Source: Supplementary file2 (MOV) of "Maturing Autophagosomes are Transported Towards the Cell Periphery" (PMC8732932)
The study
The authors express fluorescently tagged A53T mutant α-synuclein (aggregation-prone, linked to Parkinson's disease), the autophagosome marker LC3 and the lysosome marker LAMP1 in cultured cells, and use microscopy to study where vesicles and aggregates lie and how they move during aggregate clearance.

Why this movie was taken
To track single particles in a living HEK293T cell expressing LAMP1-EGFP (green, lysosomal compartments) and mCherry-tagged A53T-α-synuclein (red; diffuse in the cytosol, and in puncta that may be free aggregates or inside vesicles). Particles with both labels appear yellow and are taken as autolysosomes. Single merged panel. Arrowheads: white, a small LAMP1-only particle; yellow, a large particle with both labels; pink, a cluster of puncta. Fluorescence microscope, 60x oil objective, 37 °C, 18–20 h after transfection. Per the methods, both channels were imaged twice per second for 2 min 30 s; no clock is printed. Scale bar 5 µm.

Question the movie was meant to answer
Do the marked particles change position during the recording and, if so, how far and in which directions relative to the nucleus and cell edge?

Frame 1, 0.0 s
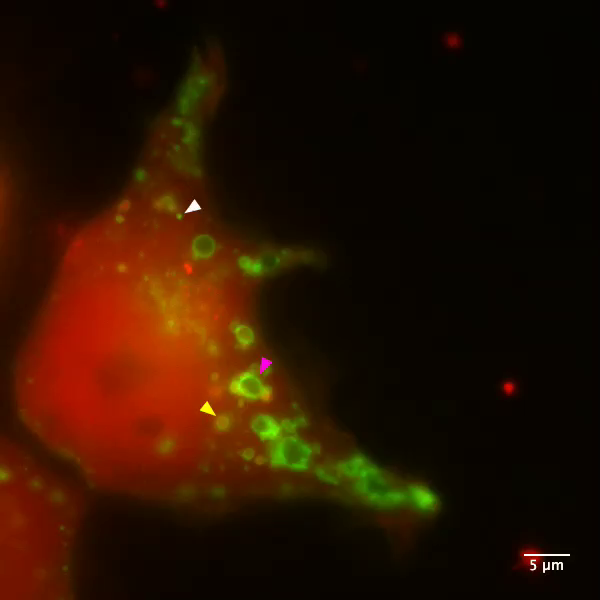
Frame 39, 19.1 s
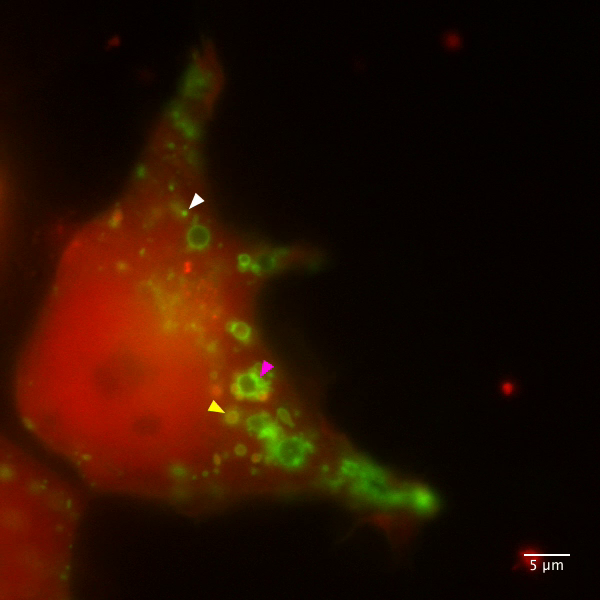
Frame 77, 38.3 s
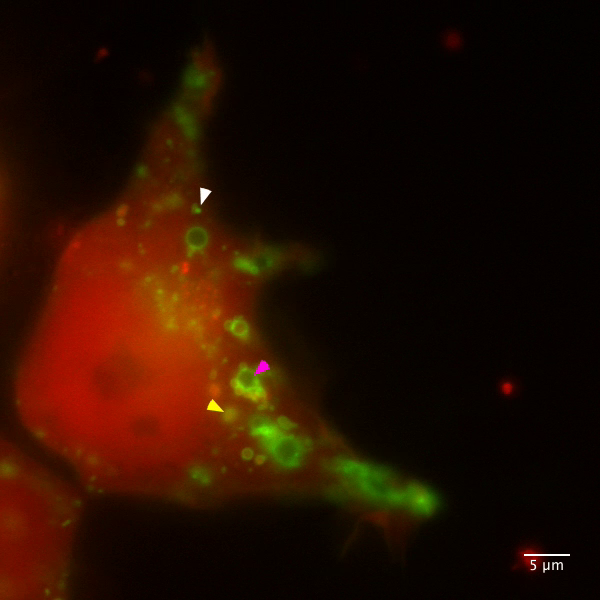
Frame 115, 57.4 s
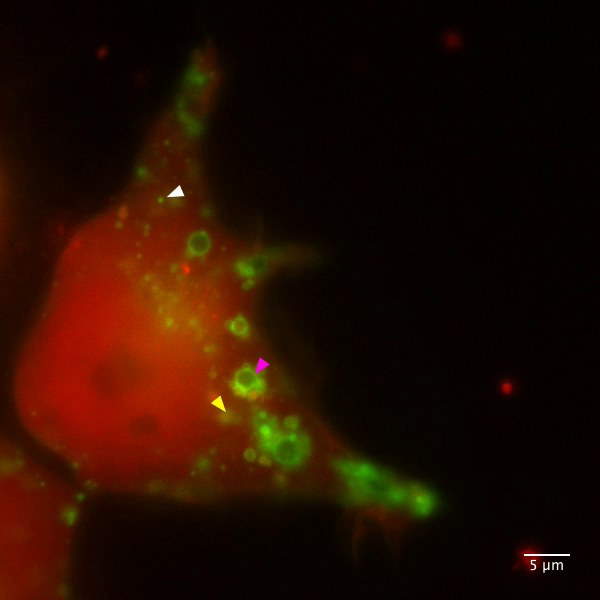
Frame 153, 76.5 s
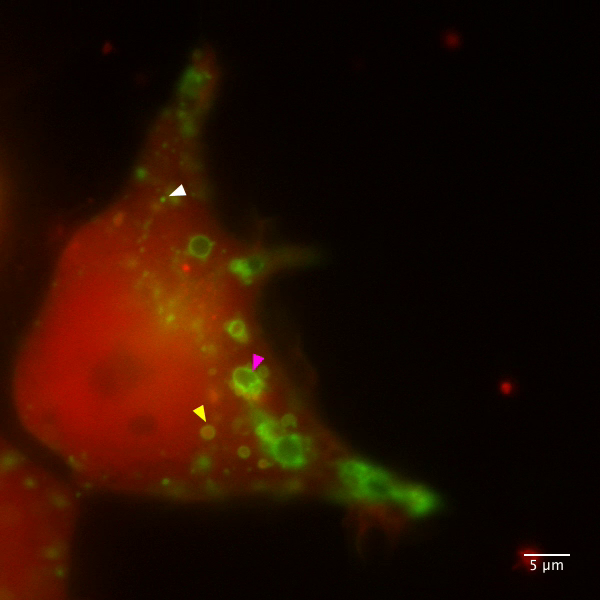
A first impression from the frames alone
An elongated, alpha-synuclein-rich, LAMP1-positive carrier appears to shuttle outward, back and outward again along one corridor. The frames and notes show runs of about 3.7 um out (3.5-7 s), 4.7 um back (17-24 s) and 6 um or more out (41-47 s) at 0.7-1.2 um/s. The elongated body is visible beside the double-labelled particle at 42.8 s. Lysosomes are known to travel on microtubules. Inference: one cargo-loaded carrier reverses on one track, so alpha-synuclein load does not by itself prevent fast transport. It is the fastest large object in the cell, is not marked by an arrowhead, and passes the nearly stationary double-labelled particle without stopping.

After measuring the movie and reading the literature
Synuclein-loaded vesicle runs out, back, then elsewhere
In one cell, one small vesicle carrying both the Parkinson's protein and a lysosome marker ran about 4 micrometres towards the cell edge, waited about 9 seconds and came back over the same line; about 20 seconds after that return, a matching vesicle, probably but not certainly the same one, ran out along a clearly different line.

This is one vesicle in one cell, and the paper has no second movie, so nothing here can be generalised; microtubules, motors and an unloaded control are all missing.

The first reader picked out an unmarked orange body that seemed to shuttle between nucleus and cell edge. It is there. A compact spot carrying tagged A53T-synuclein and LAMP1 runs outward 4.3 µm in 4 s, returns 5.6 µm in 5.5 s, and a matching spot runs out 6.8 µm in 5.5 s, each at 1.0-1.2 µm/s with brief faster bursts.

The double label is genuine. Red-only debris leaks about 4% into green, and in sharp frames the carrier's red/green ratio (0.68-0.79) is matched by about one spot in 25. Red leads green in the direction of travel and the lead flips on reversal (34 of 38 frames in the expected direction), as two successive exposures of one moving body should; static structures also show some offset, so this is support, not proof.

Identity differs between gaps. After the first run the vesicle stays in view, out of focus at the margin, for about 9 s until it returns, and the return overlies the outward path within 0.06 µm over the middle stretch. One track or one bundle would do this. Before the third run it fades beside the nucleus, is faintly suggested until frame 65, and is unseen until a similar body emerges 1-1.7 µm away at frame 82-83. I put the same vesicle at about 70%; a body that had been against the arrowed particle is the main alternative.

The 'one corridor' claim fails for one run of three: the last lies 1.4-2.8 µm aside, then slides along the margin and parks. It also slows just past the arrowed particle, which itself moves. 'Fastest large object' was not established.

This is stop-and-go bidirectional lysosome transport. The source paper says all vesicle classes move both ways and plots 236 double-labelled particles; this one lies in the fast tail with an ordinary run length, and is neither marked nor described. Lysosomes of different size move at comparable speeds, and A53T-synuclein particles in neurons move at about 1.6 µm/s, slightly slower than wild type. One loaded vesicle moving fast is expected and says nothing on whether load alters transport.

A modest point remains: scoring direction from start and end distance alone would hide an out-and-back trip. How often such trips occur is untested.

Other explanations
1) Different vesicles. A/B: against, the continuous wait at the margin; about 5%. B/C: for, blind gap and different route; about 30%.
2) Within that 30%: C came off, or had been hidden against, the arrowed particle. For: they touch at frames 83-84 and the arrowed particle has red/green 0.52. Against: at frames 82-83 C is a separate faint patch on the nuclear side, coming into focus as it passes. About 12%.
3) Bleed-through. Against: about 4% from red-only debris. Under 2%.
4) Drift, focus, splicing. Against: neighbouring punctum steps at median 0.1 µm/s, no repeated frames. Focus does explain dimming at both ends of the runs and hence the identity gap. Under 2% for the runs themselves.
5) Aggregate stuck to the outside of a lysosome rather than inside it: not separable at this resolution; about 5%. A LAMP1-free aggregate is excluded by the green signal.

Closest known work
Nearest: PMC8732932 (source, opened): same class, same cell, bidirectional motion reported. Left as new: only the path of this single vesicle.
PMC3908945 (opened): lysosome active-run velocities with medians 0.56-0.67 µm/s in both directions, unaffected by doubled diameter; no synuclein.
PMC2830200 (opened): eGFP-synuclein particles in neurites move both ways with pauses, 1.85 µm/s, A53T 1.56 µm/s; neurons, no LAMP1. The small A53T slowing there goes against any general reading that the mutant has no effect.
PMC8291706 (opened): synuclein fibrils shift LAMP1 lysosomes to the periphery; populations, not single reversals.
PMC4650722 (opened): synuclein overexpression reduces the number of moving synaptophysin vesicles; A53T moving-vesicle velocity unaffected.
PMC9452499, PMC10662051 (abstract only): bidirectional lysosome transport; reversals from opposed motors.

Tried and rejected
'Same corridor' for run 3; 'nearly stationary' neighbour and 'without stopping'. Motion blur as cause of elongation (100 ms exposure; aspect 1.6-1.8 at about 0.4 µm/s). Bleed-through (the first debris control in a check missed the debris and was discarded). Automatic track of the arrowed particle locked on to the arrowhead after frame 84 and was discarded. Speed survey lost the fastest segments. Static colour-offset control was noisy, peak-based (2.2,1.7) px in a check and patch-based 0-3.6 px in a check, so no fixed channel shift was subtracted. After about frame 118 the body was followed only by eye.

